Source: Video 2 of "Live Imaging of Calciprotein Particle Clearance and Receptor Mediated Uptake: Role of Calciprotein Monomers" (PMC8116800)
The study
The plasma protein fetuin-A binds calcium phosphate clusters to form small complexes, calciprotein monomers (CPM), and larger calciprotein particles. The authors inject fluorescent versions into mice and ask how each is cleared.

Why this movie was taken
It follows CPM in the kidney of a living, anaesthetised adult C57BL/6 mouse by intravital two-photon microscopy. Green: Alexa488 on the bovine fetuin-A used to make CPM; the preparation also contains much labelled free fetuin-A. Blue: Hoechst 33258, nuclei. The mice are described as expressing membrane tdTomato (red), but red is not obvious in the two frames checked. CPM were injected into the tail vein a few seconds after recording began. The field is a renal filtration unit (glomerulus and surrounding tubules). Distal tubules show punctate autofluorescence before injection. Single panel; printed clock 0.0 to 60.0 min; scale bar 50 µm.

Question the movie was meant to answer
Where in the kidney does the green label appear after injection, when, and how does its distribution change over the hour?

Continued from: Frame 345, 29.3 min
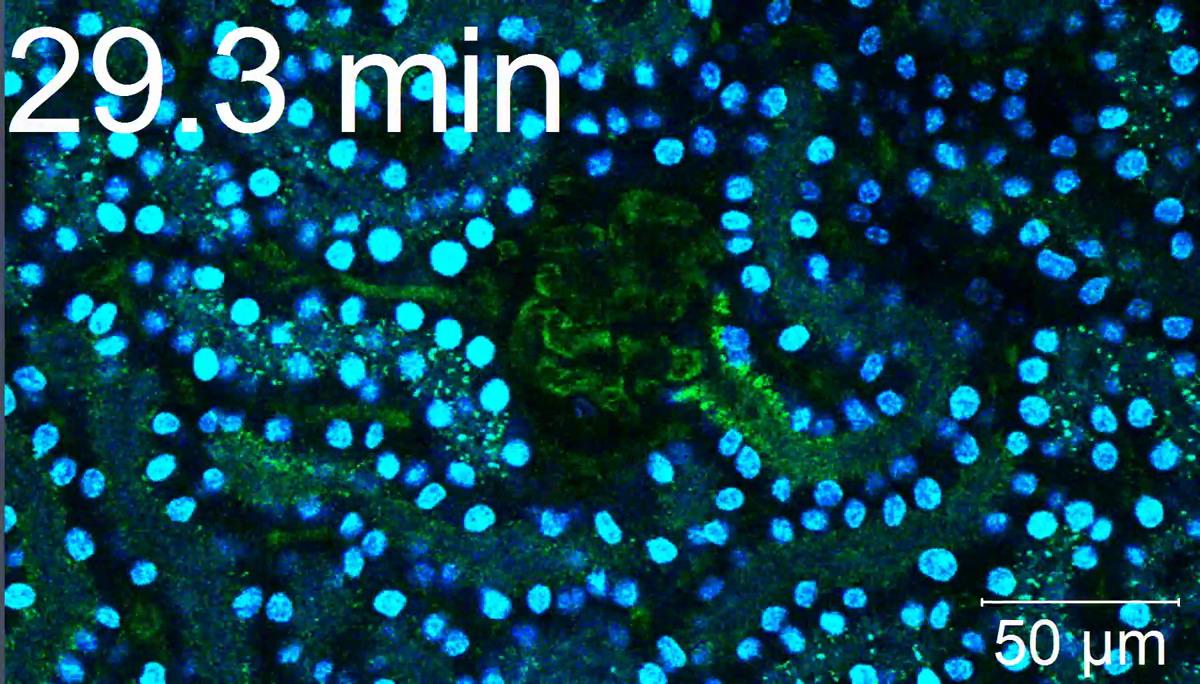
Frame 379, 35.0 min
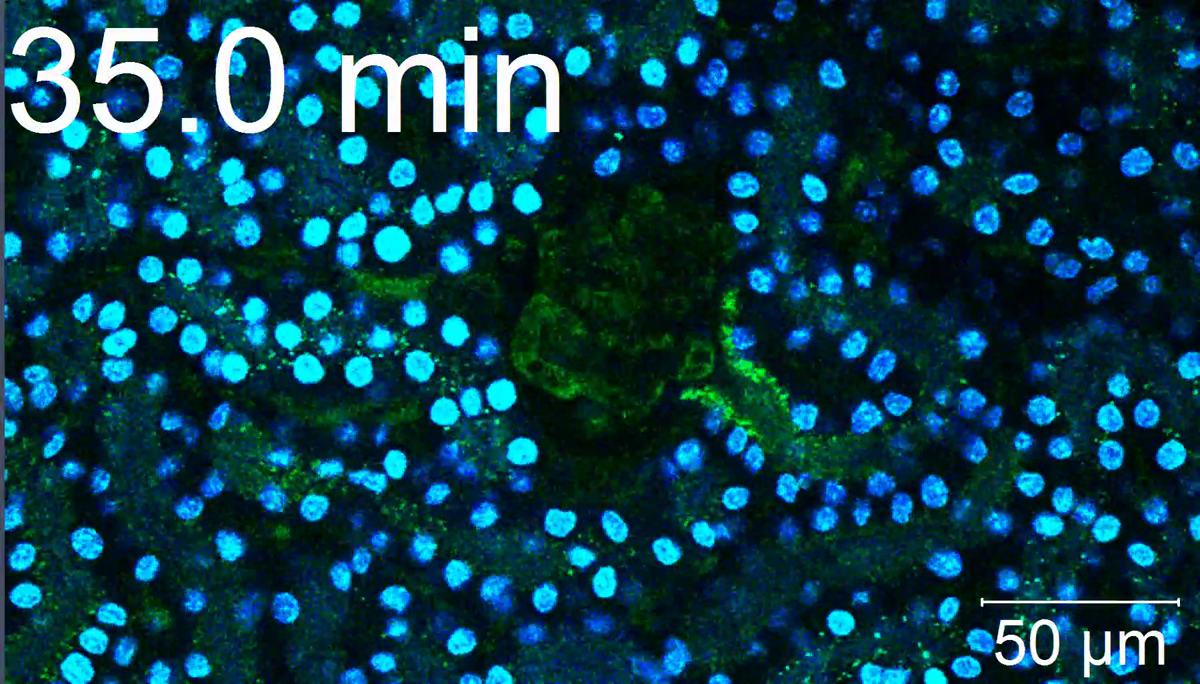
The first proximal tubule cells still hold their captured fetuin-A, and the brightest label stays at the tubule's mouth. Through 34.0 min the granular row along the apical border persists with little net gain. In the plane reached at 35.0 min, it appears as two bands that flare apart toward Bowman's space, with a darker lumen between them. This funnel shape strengthens the reading of a urinary pole. It also places the strongest label at or in the apical cell border, as expected for brush-border binding or endosomes just beneath it, rather than in the flowing filtrate. The label still falls off along the curve.

The glomerular loops become fainter and less distinct, and nearby capillaries fade. Falling plasma label could contribute, but nuclei shift in steps, especially after 34.0 min, so the plane change confounds any clearance rate. The second tubule's patch also breaks into sparse granules, which is equally ambiguous. Presumed distal puncta thin out with the same shift and show no accumulation.

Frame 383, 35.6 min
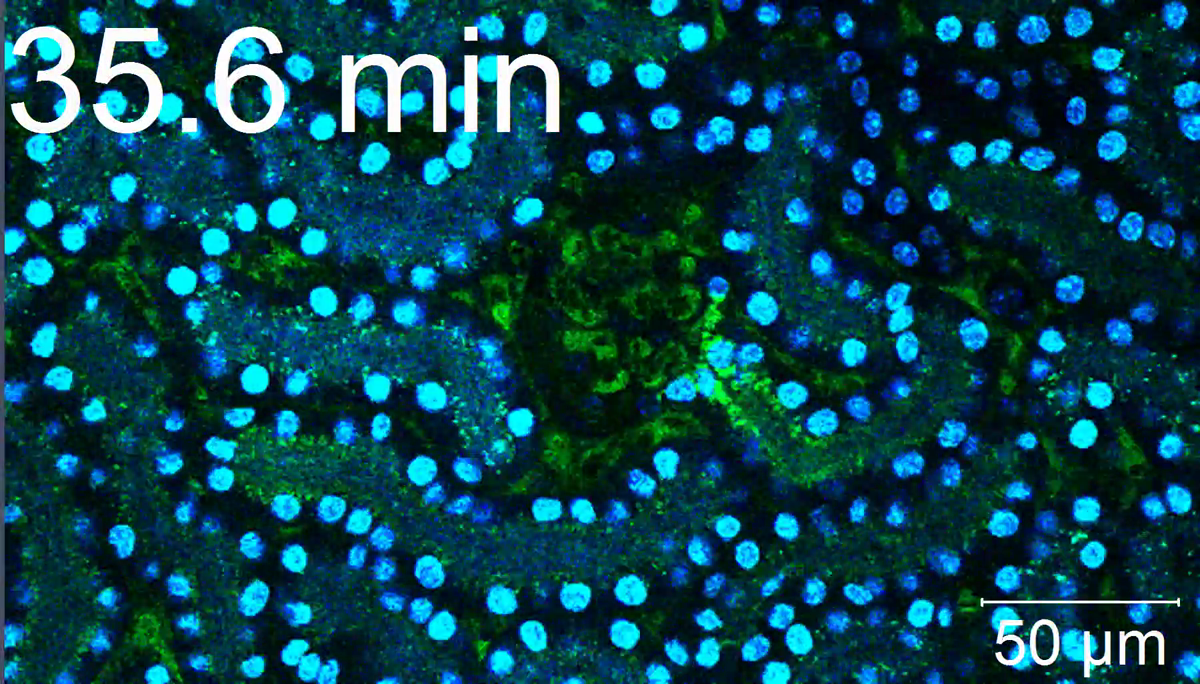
Labelled fetuin-A is still circulating at 35.6 min, so the glomerular dimming of the last ten minutes was mostly a change of depth, and my allowance for falling plasma label now has little support. Nuclei throughout the field are replaced step by step from 35.1 min, which means the focus is moving through the tissue. As it does, the tuft's loops regain bright rims and branching peritubular capillaries reappear between the tubules, far too quickly and widely for new delivery.

The first proximal segment keeps its bright granules at every depth crossed, so the captured protein spans a thickness of epithelium. By 35.6 min some granules lie close to nuclei where the plane probably grazes the tubule wall, so their apical position is harder to judge here. The second tubule's granular patch also returns, weaker than the first.

Presumed distal puncta brighten, then fade, with depth. Many appear in both the Hoechst and Alexa488 channels, which fits broad autofluorescence rather than uptake.

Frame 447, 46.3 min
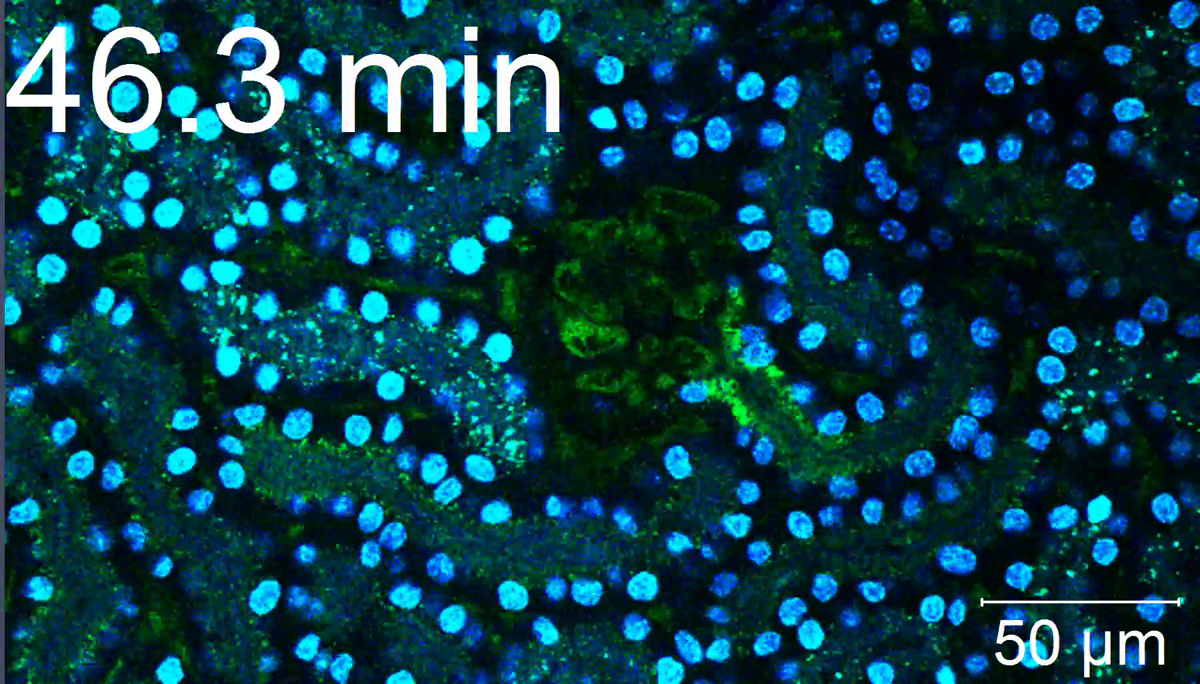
The first proximal tubule cells keep their captured fetuin-A, while label further along the tubule and in the vessels slowly weakens. The granular bands at the tubule's mouth persist with little loss from 35.6 to 46.3 min through several shifts in nuclei, and they remain the brightest label in the field, brighter than the plasma in the tuft. Around the bend the label fades by nearly a fifth over the same minutes, and the second tubule keeps only a fainter patch, so what remains is increasingly concentrated near the urinary pole. Such retention fits protein held in apical endosomes, perhaps en route to lysosomes, although continued delivery could also sustain it.

The tuft dims by only about a tenth, little more than the Hoechst signal, but individual vessels change unevenly. The vessel below the tuft is bright at 37.5 min and much fainter by 39.1 min, while a capillary between the left-hand tubules lasts until about 44.5 min. This staggered loss suggests drifting depth, though slow plasma clearance could add to it.

Presumed distal puncta become slightly coarser and brighter, but in both channels, which still favours autofluorescent vesicles over uptake.

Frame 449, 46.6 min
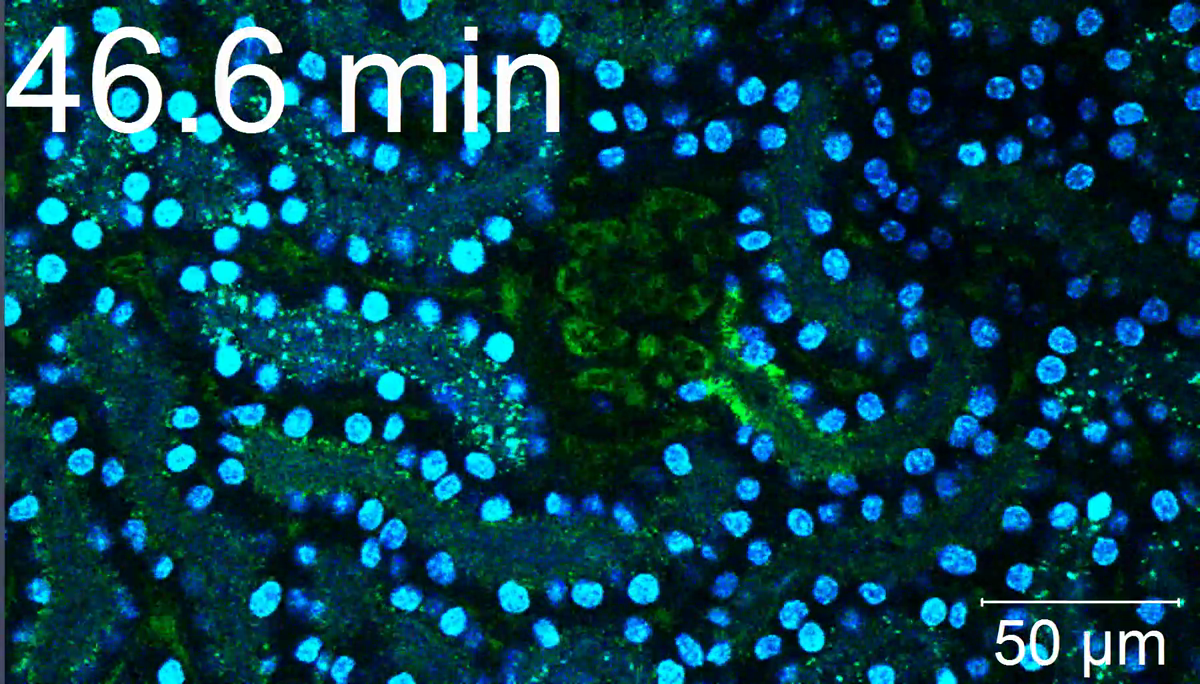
The kidney is essentially in a steady state over these 20 seconds: the first proximal tubule cells hold their captured fetuin-A, and a weaker pool of label still circulates. The granular bands at the tubule's mouth keep the same place and fall-off around the bend, as expected for protein bound at or stored beneath the apical membrane, where any turnover is probably too slow to show in so short a time.

The glomerular loops, by contrast, change slightly in outline, and one bright loop on the side away from the urinary pole becomes fainter by 46.6 min. Most nuclei barely move, so passing red cells could be rearranging the labelled plasma, although a small change of depth in the tuft would look similar. This is too brief and local to indicate clearance. Bowman's space stays dark, and the presumed distal puncta show no sustained gain.

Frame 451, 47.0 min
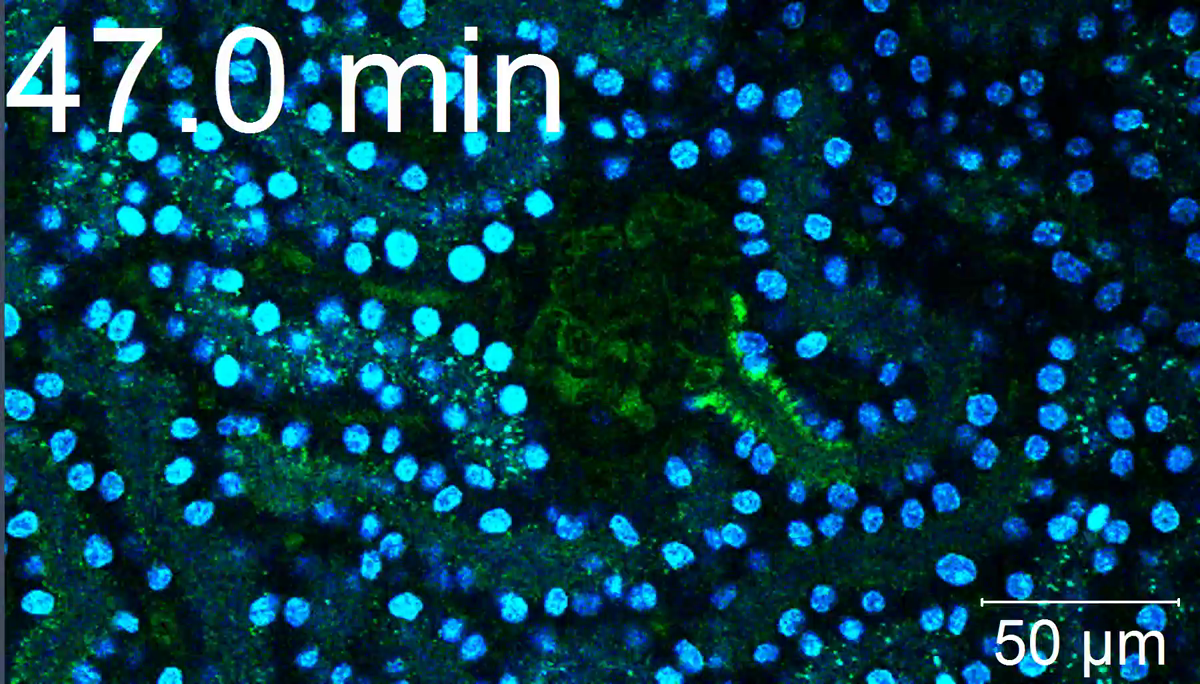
The first proximal tubule cells still hold their captured fetuin-A, and the tissue's physiology shows no clear change in these 24 seconds. Nuclei are replaced across the whole field by 46.8 min and then largely settle, so the kidney has moved to another depth. The dimmer tuft with redrawn loops, the capillary that sharpens to its left, the second tubule's smaller patch and the sparser presumed distal puncta all change with that step, too fast for clearance or uptake.

The bands at the tubule's mouth survive the step, again showing that captured protein extends through the epithelium's depth. In this plane they flank a darker lumen, and short, tooth-like streaks run from the lumen side toward the nuclei. That pattern fits label in the brush border and in endosomes just beneath it, probably with some carried deeper into the cells, but this resolution cannot separate these compartments. Label still weakens toward the bend.

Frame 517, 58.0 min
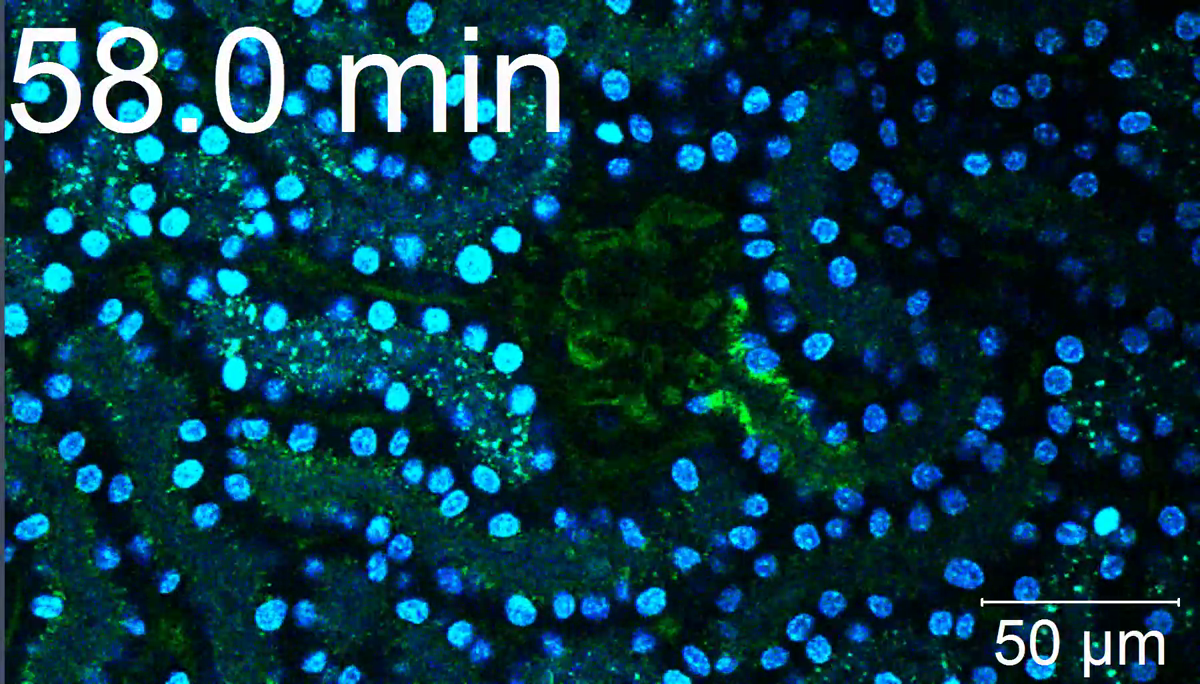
Nearly an hour after injection, the first proximal tubule cells remain the main site of captured fetuin-A, while a weaker pool still circulates. A step in depth by 48.8 min brings labelled glomerular loops and a vessel below the tuft into view. That vessel is still clear at 50.6 min but almost gone by 52.5 min, and the loops then fade as nuclei keep shifting, so drifting depth explains much of this, though slow plasma clearance could contribute.

The bands at the tubule's mouth stay bright throughout. By 58.0 min they are coarse and clumped, with label around the nucleus beside Bowman's space and only fine granules further along the bend. Clumping could mean endosomes fusing or maturing toward lysosomes, but an oblique cut through the wall would look similar. The second tubule keeps its fainter, fine-grained patch, consistent with weaker capture there.

Presumed distal puncta brighten in both channels as depth changes, still favouring autofluorescence. Because free labelled fetuin-A was also injected, this retention cannot be assigned to CPM alone.

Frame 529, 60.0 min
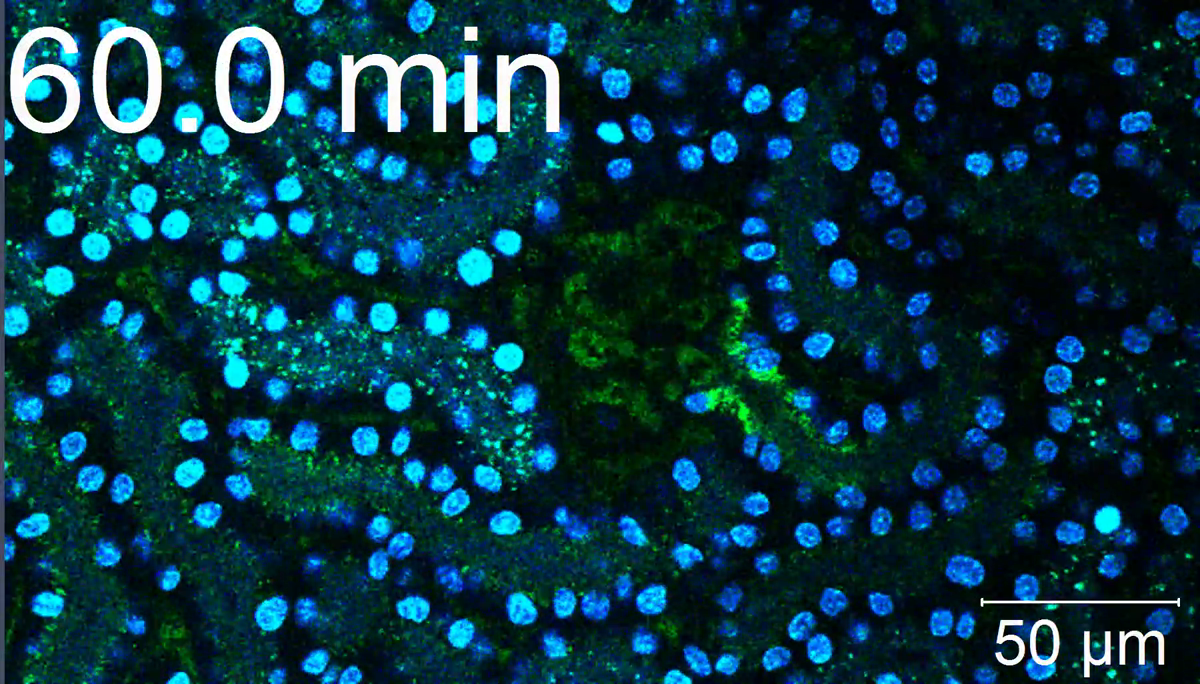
The kidney ends the hour in much the state it held at 58.0 min: the first proximal tubule cells keep their captured fetuin-A, and a weaker labelled pool remains in the vessels. The coarse bands at the tubule's mouth persist with the same steep fall-off around the bend. That stability suggests the clumping noted earlier is not rapidly progressing, though two minutes is short for endosome maturation.

The glomerular loops lose some of their ring-like rims and look patchier by 60.0 min, and a slender capillary left of the tuft fades into fragments. The tuft's overall label barely changes, so passing red cells or slight tissue motion explain this better than clearance.

Over the hour, label appeared first in glomerular capillaries, then a second or two later in peritubular vessels, and from about 2 min at the early proximal apical border, where it rose for about twenty minutes and then stayed. This supports filtration followed by capture, but cannot separate intact CPM from free fetuin-A. The presumed distal puncta are brighter than before injection, but in both channels and in proportion, which fits a growing autofluorescence better than uptake.

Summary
The glomerulus filters plasma, and the proximal tubule normally retrieves filtered protein by apical endocytosis. At 0.0 min no labelled fetuin-A was detectable. It lit the glomerular capillaries at 0.3 min and the peritubular capillaries a second or two later, following the kidney's serial circulation. The bolus peaked within seconds, fell to about half by 0.45 min, and then held steady. From 0.6 min closed tubule lumens opened, first beside the glomerulus and then further away, and closed again between about 5 and 13 min. From about 2 min a faint line bordered the lumen of the curved tubule beside the glomerulus, the first hint of capture. It rose gradually, with weaker, more diffuse gains in other tubules between 6 and 14 min, and became granular bands by about 23 min. These bands then persisted through repeated changes of depth to 60.0 min, while label around the bend faded much more. This fits protein bound at the brush border or held in endosomes, perhaps still being replenished. Bowman's space stayed largely dark, probably because the filtrate was dilute. Plasma label changed little to 25 min. By 60 min the tuft was about a third dimmer, but the Hoechst signal fell by about a quarter, so any clearance was slow.

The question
The movie answers this in good part. The order is clear: no label at 0.0 min, glomerular then peritubular capillaries at 0.3 min, a faint apical line in the first proximal segment from about 2 min, clear by 5.6 min, close to its maximum by 23.3 min, and retained at 46.3 and 60.0 min. The site supports filtration followed by apical capture, although labelled filtrate was never seen directly. In other intravital work the earliest proximal segment likewise takes up filtered proteins first [PMC9522658], and it has the greatest capacity for such uptake [PMC8988037]. Presumed distal tubules gained no overall label, and their puncta existed before injection, so they give no evidence of uptake. Exact rates remain uncertain because depth shifts. The label reports fetuin-A, so intact CPM cannot be separated from free labelled protein or fragments; a free fetuin-A control would be needed.

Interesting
First, captured label falls steeply from the urinary pole, to less than a third about 60 µm along the tubule by 23 min, and the gradient steepens later. It also reaches a short way up beside Bowman's space. The first cells may remove most of the filtered protein, and tubule-like cells may line part of the capsule. I am fairly sure of the gradient and unsure of its cause. Three-dimensional imaging with megalin staining, dose variation and megalin-deficient mice would test it.

Second, tubule lumens opened from 0.6 min, beside the glomerulus about 15 seconds before more distant lengths, and closed over the next ten minutes, with the tubule's mouth closing last. The injected volume may have briefly raised filtrate flow. I am confident that they opened and closed, because the order is consistent, the closure shows in nearly matched planes, and another recording from the same study shows lumens opening within 1 to 3 min of label arrival with nuclei in place. The cause is uncertain; vehicle injection with a freely filtered dextran would test it.

Third, presumed distal puncta become roughly twice as bright over their surroundings in both channels, including in planes resembling the earliest ones. Depth alone is therefore an incomplete explanation, and Hoechst trapped in lysosomes or light-induced autofluorescence is possible. Confidence is low to moderate, since image noise also changes; spectral imaging of uninjected and Hoechst-free mice, with lysosomal markers, would help.

